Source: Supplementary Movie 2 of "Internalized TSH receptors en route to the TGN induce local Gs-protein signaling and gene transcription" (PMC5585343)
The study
The authors follow the hormone TSH, bound to its own endogenous receptor, inside living primary mouse thyroid cells, and ask where in the cell the receptor goes and signals after stimulation.

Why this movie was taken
It is a zoomed-in view of a small region of one cell. The cell expresses ST-RFP, a marker of the trans-Golgi network (TGN), and was given fluorescent TSH (TSH-647) for 10 min, then washed; filming follows removal of the ligand. TSH-647 reports TSH/receptor complexes. The two channels are overlaid in green and magenta, and white is where both are bright. The text does not state the colours for this movie; TSH is probably magenta and the TGN marker green, as TSH is magenta in the paper's other movies. Single panel, live HILO (inclined-light) imaging, one frame every 5 s, 120 frames (about 10 min). No clock or scale bar is visible; the exact start time is not given.

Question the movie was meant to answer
How do structures carrying labelled TSH and structures carrying the TGN marker move and behave relative to each other over time?

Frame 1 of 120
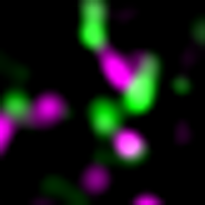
Thyroid cells sense TSH through a Gs-coupled receptor on their surface, which raises cAMP and drives thyroid hormone production. After binding, hormone and receptor can be internalised together, and in thyroid follicles from mice the internalised receptor was found to keep raising cAMP [PMC2718703]. From endosomes they may be recycled, degraded or, by the retrograde route known for other cargos, carried to the trans-Golgi network (TGN), the sorting station where ST-RFP, a sialyltransferase-based marker, resides. The experiment asks whether TSH-carrying compartments meet TGN membranes, and whether they touch briefly, stay together or merge.

With ligand washed out, the cell already holds TSH/receptor complexes in discrete rounded or elongated compartments, probably endosomes loaded during the 10 min pulse (taking the channel assignment from the paper's other movies). The TGN appears as separate ovals and short tubules, probably pieces of a network only partly caught in this thin illuminated slice. Several compartments already lie side by side: an elongated TSH carrier spans the gap between two TGN elements, with both signals overlapping where it meets the larger one. That larger element also carries weaker TSH over much of its length, whereas the oval TGN element beside it has almost none, so some hormone had probably reached it before filming. Below them, a bright TSH compartment overlaps ST-RFP along one edge, while other TSH structures carry little or none. The overlap could mean shared membrane or merely close apposition, since light microscopy blurs the two; one frame cannot show arrival or fusion.

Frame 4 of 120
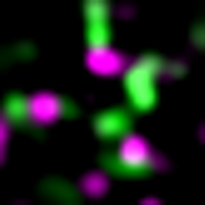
The TSH carriers keep close to TGN membranes while both compartments change shape within seconds, so contact here is dynamic and so far without visible merging. Over about 15 s, the elongated carrier that bridged two TGN elements progressively shortens and swings round, ending as a compact body against the tip of the upper TGN tubule. Its bright overlap with the larger element is lost, leaving only faint TSH signal between them. The larger element nevertheless keeps weak TSH along its own length as it bends, so part of its TSH does not belong to the carrier that withdrew. Microtubule motors pulling on a membrane held at one end could shorten the carrier in this way, though tilting out of the thin illuminated slice could also do so.

The lower TSH compartment shifts slightly yet keeps its overlap with ST-RFP, which now forms a broader crescent beneath it. That persistence makes a chance crossing less likely and suggests tethering or shared membrane, but does not show cargo transfer. The neighbouring TGN element briefly stretches toward the larger one, then rounds up again, showing that the TGN itself is pliable.

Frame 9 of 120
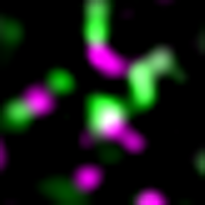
The lower TSH carrier deepens its contact with the TGN over these 25 s, as both membranes reshape. The ST-RFP crescent beneath it swings to its side and links with the central TGN element, which then seems to divide: one part rounds up beside the left-hand TSH compartment, the other reaches the carrier. Fission is likely, though a connection leaving the thin illuminated slice would look similar. The carrier, compact until then, draws out within about 5 s into a tubule with its tip in the TGN element; by the last frame that end overlaps strongly with ST-RFP, leaving a thinner TSH tail outside.

Motor pulling on a tethered membrane probably produces this shape. It fits docking, perhaps the start of fusion, but stacked membranes could also overlap, and cargo transfer is unproven.

The upper carrier stays at its TGN tubule tip and stretches back toward the larger element, so its earlier shortening was reversible.

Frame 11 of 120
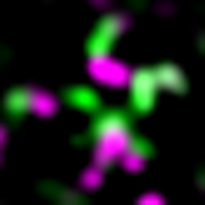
The TGN and TSH carriers continue to trade contacts, and the deep overlap at the lower carrier proves transient. Over 10 s its strongest shared signal fades, and the TSH-rich body lies mostly beneath a concave cap of ST-RFP, touching along its rim. This fits a carrier cradled by TGN membrane, or partly withdrawn, better than steady merging; brief fusion remains possible.

The carrier also remodels: its outer end becomes a distinct lobe, while its main body broadens toward the TSH compartment below, perhaps by joining the faint TSH spot beside it. A thin TGN process now reaches the outer lobe, so one TSH cluster meets the TGN at several points.

The rounded TGN piece leaves the left-hand TSH compartment, elongates and reconnects with the central element. The fission I suggested was therefore either quickly reversed or only a thin link hidden from the slice. The upper carrier thickens but keeps both TGN contacts as all three shift together, which supports tethering.

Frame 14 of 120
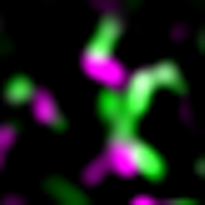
The TSH compartments now appear to coalesce while the TGN rebuilds around them, so the contact changes place without being lost. Over about 10 s the lower carrier's main body and outer lobe join into one mass, linked by a faint neck to the TSH compartment below. This looks like homotypic endosome fusion, or lobes of one tubular endosome drawing together. Five seconds later the mass is compact, and its strongest overlap with ST-RFP lies along its flank rather than under the cap.

The thin TGN process there has thickened and brightened as the central element narrowed and dimmed, perhaps because membrane flowed into it, though movement into the illuminated slice could contribute. The central element also swings up and joins the larger one, supporting a connected TGN.

The left-hand TSH compartment pulls partly away from its round TGN partner while a small ST-RFP spot appears at its opposite end. The upper carrier holds its contacts, again favouring tethering over full merging.

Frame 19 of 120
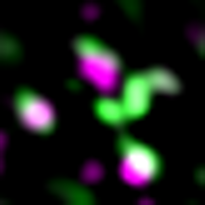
The TSH carriers now engage the TGN more deeply at three sites, and at the lower one carrier and TGN appear to separate together from the main network. The stalk joining the lower TGN piece to the central element thins over about 15 s to a faint thread, probably scission in progress. As it thins, that piece shifts from lying beside the TSH mass to overlapping it strongly, and the overlap lasts at least 10 s. Fusion or wrapping could explain this, as could stacking in depth, and a TSH-rich side still lacks ST-RFP. The mass also loses its link to the neighbouring TSH compartment, so any joining there was not lasting.

The left-hand TSH compartment is re-met by its round TGN partner within 5 s, and ST-RFP then spreads over most of it, suggesting membrane mixing or engulfment. The upper TGN tubule folds from tip contact to lie along its carrier's flank, widening their interface. A central TGN process extends beside that carrier, then retracts into a rounded lobe, perhaps shedding a small fragment.

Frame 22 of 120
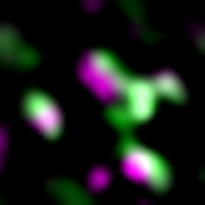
The TGN stays connected while its membranes slide along the TSH carriers, so most of these contacts look more like extended docking than completed merging. The thread to the lower TGN piece persists and then thickens by the last frame, so the scission I suggested at frame 19 did not complete. That piece stretches along its carrier's flank over 15 s, and the strong overlap narrows to a band between a TSH-rich side and a TGN-rich side. The nearby TSH compartment brightens and is briefly bridged to this carrier, then separates again.

The left-hand pair also re-sorts toward opposite ends, with a shared zone between, which weakens full mixing or engulfment.

Above, the TGN tubule joins the larger element within about 5 s and stays joined, lining the carrier's flank. As that carrier loses about a quarter of its TSH-rich signal over 15 s, the larger element's TSH rises by roughly 40% while its ST-RFP stays level. Cargo transfer would explain these opposite changes better than movement of the larger element in depth, which should brighten both labels, though carrier membrane sliding over it could look the same. The central lobe fades, perhaps by draining into its neighbours or leaving the illuminated slice.

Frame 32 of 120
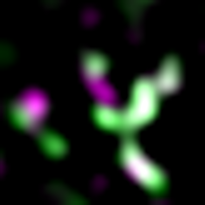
The lower TSH carrier is now almost wholly incorporated into, or aligned with, a TGN tubule, the strongest sign of merging so far. Over the first 25 s the thin stalk to that TGN piece thickens into a broad tubule as the central lobe spreads into it. The carrier's TSH-rich side then comes under ST-RFP, and by the end TSH lies along the tubule, with a TGN tip beyond it. Fusion would explain this, but so would close alignment or wrapping.

Above, the TGN lining the carrier's flank withdraws within about 10 s to a cap at its outer end. The carrier becomes a thinning TSH bridge between the cap and the network, and a TGN lobe later reaches its inner end. The larger element's TSH overlap rises meanwhile; transfer is possible, though the bridge's partial rebrightening suggests some depth movement.

The left-hand pair stays segregated: its TSH briefly throws out a tail, then gathers beside ST-RFP, while a small TGN bud elongates from the opposite end. Contact alone therefore does not ensure mixing.

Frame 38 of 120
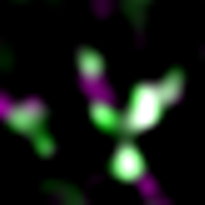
The apparent incorporation of the lower TSH carrier reverses within 5 s: most TSH slides out to the tip of the TGN tubule, so frame 32 probably caught alignment or partial fusion, not completed merging. Contact then turns productive again. Over the last 15 s the TGN piece rounds up and its core gains strong TSH signal, while the outside TSH shrinks to a thin tail pointing away. This is a better candidate for cargo entering TGN membrane, with the remainder pulled off as a tubule, though stacking in depth could mimic it. The stalk to the main network thins again.

On the left, the TSH compartment is stretched between two TGN pieces, then drawn outward. By the end, ST-RFP lies between two TSH patches and the TGN pieces have joined, suggesting a carrier being divided or wrapped.

The upper TSH bridge keeps TGN at both ends for 30 s, supporting stable tethering. The larger element's overlap strengthens as its outer lobe joins it more broadly and dims, perhaps by draining inward.

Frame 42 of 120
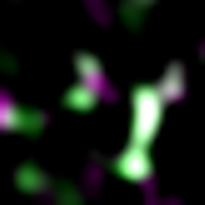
The TGN now divides and carries docked TSH with it. The central element stays joined to the network for 10 s, then detaches within about 5 s, rounds up and swings toward the outer cap while still touching its TSH carrier. The carrier's TSH condenses between the two TGN pieces, so the tether outlasts the break; motor pulling through the carrier could have helped sever the link. As the branch leaves, the larger element stretches into a tubule broadly joined to the lower piece, with TSH and ST-RFP overlapping along it. This continuity could let cargo spread, but does not show flow. The lower piece's TSH core dims, then recovers, so its gain is not simply progressive.

On the left, a TGN tubule stretches and seems to release a fragment that reaches another TGN arc within 10 s. TSH stays mostly behind, gathering at one side of the remaining ST-RFP, which weakens my division or wrapping reading. The larger element's outer lobe loses ST-RFP relative to TSH, perhaps by sorting.

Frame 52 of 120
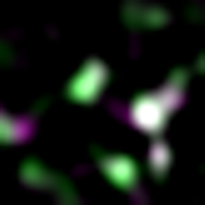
The TGN network now separates into TSH-bearing pieces, so ST-RFP and TSH leave together rather than simply parting. The tubule from the larger element to the lower piece thins over about 25 s to a faint strand carrying ST-RFP but almost no TSH, and this is lost by about 40-45 s. The lower piece meanwhile loses roughly half of its TSH relative to ST-RFP within 20 s, then recovers much of it, so the loss was not lasting. The larger element's tail becomes TSH-rich, then beads into a double-positive body on a narrow neck as its parent rounds up. This looks like a tubular carrier approaching scission, with cargo probably concentrated in the tubule; continuity with the lower piece evidently did not even out TSH.

Above, the detached central element joins the outer cap, and TSH shifts from between them to their flank. By the end that flank has faded and overlap remains mainly at one end, consistent with transfer or departure.

A very bright TSH vesicle without evident ST-RFP crosses the region in four successive frames: it appears above the cap, touches it, lies next by the left-hand pair and then on the lower-left TGN arc, and is gone 5 s later. Its steps of about two to four times its own apparent width per 5 s suggest one vesicle under motor transport, though identity cannot be proved at this frame rate. It stays about 5 s or less at each TGN piece, in contrast with the lasting tethers.

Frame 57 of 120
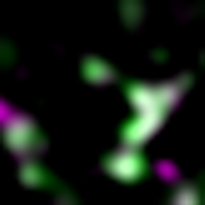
The TGN now sheds the double-positive carrier budding at frame 52, then rebuilds from its remaining pieces. ST-RFP in the carrier's neck dims within 5 s and is gone by 10 s, but a TSH compartment with little ST-RFP, earlier a side tail on the larger element, swings into the gap and spans parent and carrier for about 10-15 s. It then lets go of the parent and trails the carrier, which moves away over about 20 s. Loss of TGN membrane from the neck probably marks scission, with the TSH compartment as a remaining tether; this fits microtubule pulling on linked membranes, and shows that TSH leaves the TGN both with and without its marker.

Above, the cap piece stretches and divides. Its ST-RFP-rich half appears to dock on the larger element within 5 s; by the next frame that compact, TSH-rich body has opened into a branched tubule reaching both the remaining upper piece and the lower piece. The overlap spreads and dims, as fusion and cargo dilution would predict, though flattening or tilting could contribute. The separation I described at frame 52 was therefore temporary.

On the left, TSH concentrates at the outer end of its TGN partner as that partner links to the lower-left arc.

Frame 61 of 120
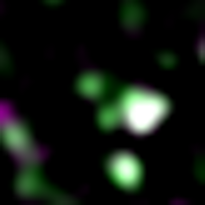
The branched TGN tubule fuses or aligns with the lower piece, then recoils within about 10 s into a compact body, so the membrane continuity is again short-lived. At first the two make one smooth double-positive tubule. Within 5 s TSH and ST-RFP gather strongly at its upper part while the connection below narrows. ST-RFP leaves this neck first, a thread of TSH-rich membrane spans it for one frame, and then it disappears, as expected for tubule scission. The lower piece rounds up with TSH still in its core, so both products keep cargo.

This rapid re-concentration weakens my dilution reading at frame 57: the dimming then was probably largely spreading or tilting of the membrane.

The compact body also puts out an ST-RFP lobe with little TSH, which suggests local sorting, while its outer TSH branch retracts, perhaps leaving a small TGN fragment. The departing carrier and its trailing TSH compartment move out of view. On the left, TSH stays at the outer end of its TGN partner, now more broadly linked to the arc.

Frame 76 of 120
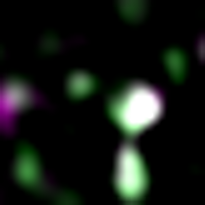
The main TGN body now holds a stable, TSH-rich core for 75 s while its edges keep budding and touching neighbours, which favours shared or tightly apposed membrane over a passing encounter. Its ST-RFP lobe is drawn back within about 25 s, so the sorting I suggested at frame 61 was at most temporary. Even so, one flank stays ST-RFP-rich while the opposite edge is intermittently TSH-rich, so mixing is incomplete; saturation hides any gradient in the core.

The lower piece stretches toward this body and touches it twice before a more lasting link forms: at about 20 s through a thin neck carrying both signals, and at about 50 s through a TSH-rich one, each gone in the next frame. At about 70 s a faint neck with both signals appears and persists into the last frame. Repeated tubule contact or brief fusion would explain this, and no one marker consistently leads.

On the opposite side, a thin TGN process grows into a bud with faint TSH, then separates as a mainly ST-RFP piece, probably by scission. On the left, the TGN partner thins to a TSH-bearing thread, breaks from the arc and stays with its TSH compartment, so docking again outlasts the TGN link.

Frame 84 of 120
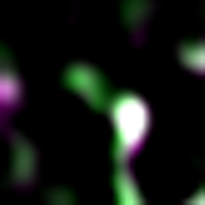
The main TGN body and the lower piece break and remake their connection again, and TSH-rich membrane is the first to span the gap. Their double-positive neck thickens for about 10 s, thins by 20 s as the lower piece stretches away, and is lost at about 25 s, leaving a TSH-rich tip on that piece. Within 5 s a faint neck with TSH but little ST-RFP bridges the gap, and over the next 5 s it strengthens and gains ST-RFP. By the last frame the body is drawn out toward the piece, with an ST-RFP tubule along one side of the junction and a TSH tail along the other. This looks like a TSH-bearing tubule acting as the tether while TGN membrane extends beside it; the side-by-side separation argues against full mixing there, although the core stays saturated in both signals.

On the other flank, a rounded TGN piece elongates along a faint ST-RFP thread and reconnects with the body, probably restoring tubular continuity. The small, mainly ST-RFP fragment instead shrinks, moves away and meets a TSH-bearing compartment, so TGN pieces exchange partners within tens of seconds. The left-hand TSH compartment keeps its ST-RFP.

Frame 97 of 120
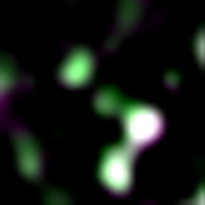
The main TGN body and the lower piece now stay linked for about 65 s, longer than their earlier contacts, while the opposite TGN branch divides. Within 10 s the side-by-side TSH and ST-RFP strands become one double-positive tubule, which weakens my argument at frame 84 against mixing at the junction. The neck then narrows and widens without a clear break, and the lower piece draws in and rounds up around a TSH-rich core. Repeated fusion or tight tethering could explain this, but a TSH-rich rim on the main body shows that sorting or segregation persists.

The opposite branch stretches and gains modest TSH signal, then reaches another small TSH-bearing element at its far end. Over the last 20 s it constricts: the outer part rounds up rich in ST-RFP, and the inner part stays joined to the body, as expected for tubule scission, possibly motor-driven.

A small carrier with faint ST-RFP and TSH appears beside the main body and moves off, perhaps a bud. On the left, TSH dims and spreads toward the arc, through departure or a change in depth.

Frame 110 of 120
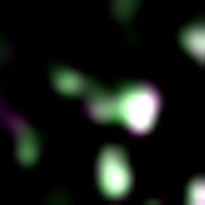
The main TGN body exchanges partners, renewing its link to the outer TGN piece as it loses the lower one. Within 10 s, paired TSH- and ST-RFP-rich strands bridge to the outer piece, so the scission I described at frame 97 was quickly reversed or incomplete. The strands become a thick double-positive tubule, recoil by 30 s, then reach out again as a weaker bridge with a TSH-rich edge. Tubule pulling and retraction, with repeated docking or fusion, would explain this.

The lower neck again becomes TSH-rich before it is lost, as at frame 61. It is gone by about 55 s, leaving an elongated, double-positive piece, so scission is likely and both products keep TSH. The main body also briefly extends a TSH-rich tip, then draws it back, suggesting local sorting without a carrier being released.

On the left, TSH gathers into a compact cap on a TGN piece of the arc, then stretches into a tail while keeping contact: tethering without evident mixing.

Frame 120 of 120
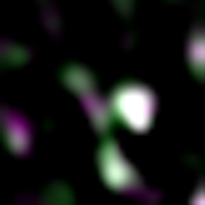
The TSH carrier on the bridge now becomes a three-way junction, through which the lower TGN piece rejoins the network. Over about 35 s that piece narrows and stretches toward the bridge's TSH-rich lobe until a faint strand with both signals spans the gap. The strand is TSH-rich 5 s later, then lost, and the link returns in the last frame mainly with ST-RFP, so this is repeated probing rather than one marker laying a path for the other. The main body's own link to the bridge fluctuates and ends thin and mostly ST-RFP, leaving a TSH-rich strand between the two TGN pieces. Motor pulling on tethered tubules, with docking or brief fusion, would fit; the separation at frame 110 was therefore short-lived.

The outer TGN piece also sheds a small ST-RFP fragment, which moves off. The lower piece's opposite end reaches another TSH carrier as its shared core dims, perhaps through spreading or tilting. The main body's TSH-rich flank swells, then shrinks without visible release. On the left, TSH condenses into a cap, then overlaps ST-RFP more along one side, possibly early mixing.

Across the movie, TSH in view moves from mostly outside ST-RFP (about 40% of its signal on ST-RFP-positive membrane at the start) to mostly on it (about 85% now), while its total changes little. This net relocation and the long-lived shared core support delivery into the TGN, probably with fusion; close wrapping or docking below the resolution is not excluded.

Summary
After TSH binds its Gs-coupled receptor, thyroid cells internalise hormone and receptor together; here TSH-647 marks those complexes (the channel assignment is inferred) and ST-RFP the TGN. When filming starts, most TSH carriers lie beside separate TGN elements and overlap them at edges, but the larger TGN element already holds weak TSH. By about 65 s, TGN pieces have joined into a branched network gripping carriers at several points. From about 95 s the upper carrier loses most of its TSH as the larger element beside it gains, roughly doubling by 185 s while its ST-RFP rises by only about a quarter. Contacts at the lower carrier deepen and reverse over the same period. By 205 s, TSH overlaps ST-RFP along a broad TGN tubule and in the lower piece. Between 255 and 300 s, the network thins, breaks and rejoins, and a carrier bearing both signals leaves. From about 300 s, the main TGN body recoils into a compact, TSH-rich core that persists to the end (595 s) while its tubules repeatedly lose and regain neighbours. Motor pulling, tethering, fission and fusion would explain this remodelling, but none was tested directly.

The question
TSH-bearing and TGN structures touch, stay together while moving and changing shape, and exchange partners; they do not simply cross paths. The net result is relocation: about 40% of the TSH signal lies on ST-RFP-positive membrane at the start, 70% by about 100 s, 80% by about 200 s and 85-90% through most of the later frames, while total TSH in view changes little. Docking can outlast breaks in the TGN (frames 42 and 76), and a double-positive carrier departs (frames 52–57). Some meetings are brief: one bright TSH vesicle passes several TGN pieces within 15 s without staying (between frames 42 and 52). The left-hand pair is still partly segregated at the end.

The movie shows clearly that the association is close and dynamic and that TSH accumulates where the TGN marker is. Fusion is the simplest reading of the long-lived shared core and of the carrier's loss matching the TGN element's gain, but blurring, saturation and depth leave wrapping and tight apposition possible. The behaviour is not peculiar to this region: in the paper's whole-cell movie, the share of TSH-positive area on ST-RFP outside it rises from about 25% to 80%, against 3–7% when one channel is displaced. Total TSH there also falls by about a third, so loss of outside TSH contributes, but the area of shared signal still grows.

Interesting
1. The links between the main TGN body and the lower piece change composition as they break and form. Some necks are TSH-rich before breaking (frames 61 and 110) or on forming (frame 84), others carry mainly ST-RFP (the break before frame 52, the join at frame 120) or both. TSH-bearing tubules may therefore bridge the TGN at times, without a fixed order. I am moderately sure of the variation and unsure of its cause; the necks are faint, and a lag between channels could contribute. Simultaneous super-resolution imaging, correlative electron microscopy and acute dynamin or golgin disruption would test it.

2. The main body keeps a TSH-rich edge beside its shared core (frames 76 and 120), perhaps a sorting domain or an attached endosome. Neighbouring structures show no matching offset between the channels, so misregistration is an unlikely cause. Confidence is moderate. Unsaturated volumetric imaging, with labelled receptor, retromer and endosome markers, could distinguish these.

3. The double-positive body that detaches around frames 52–57 may carry TSH away from the TGN, for recycling or degradation, or may be a TGN fragment dragged by a docked endosome, since a TSH-rich compartment still linked it to its parent after the ST-RFP neck was lost. Departure is fairly certain, its fate unknown. Longer tracking with Rab11 and Rab7 markers, and nocodazole treatment to test microtubule dependence, would help.

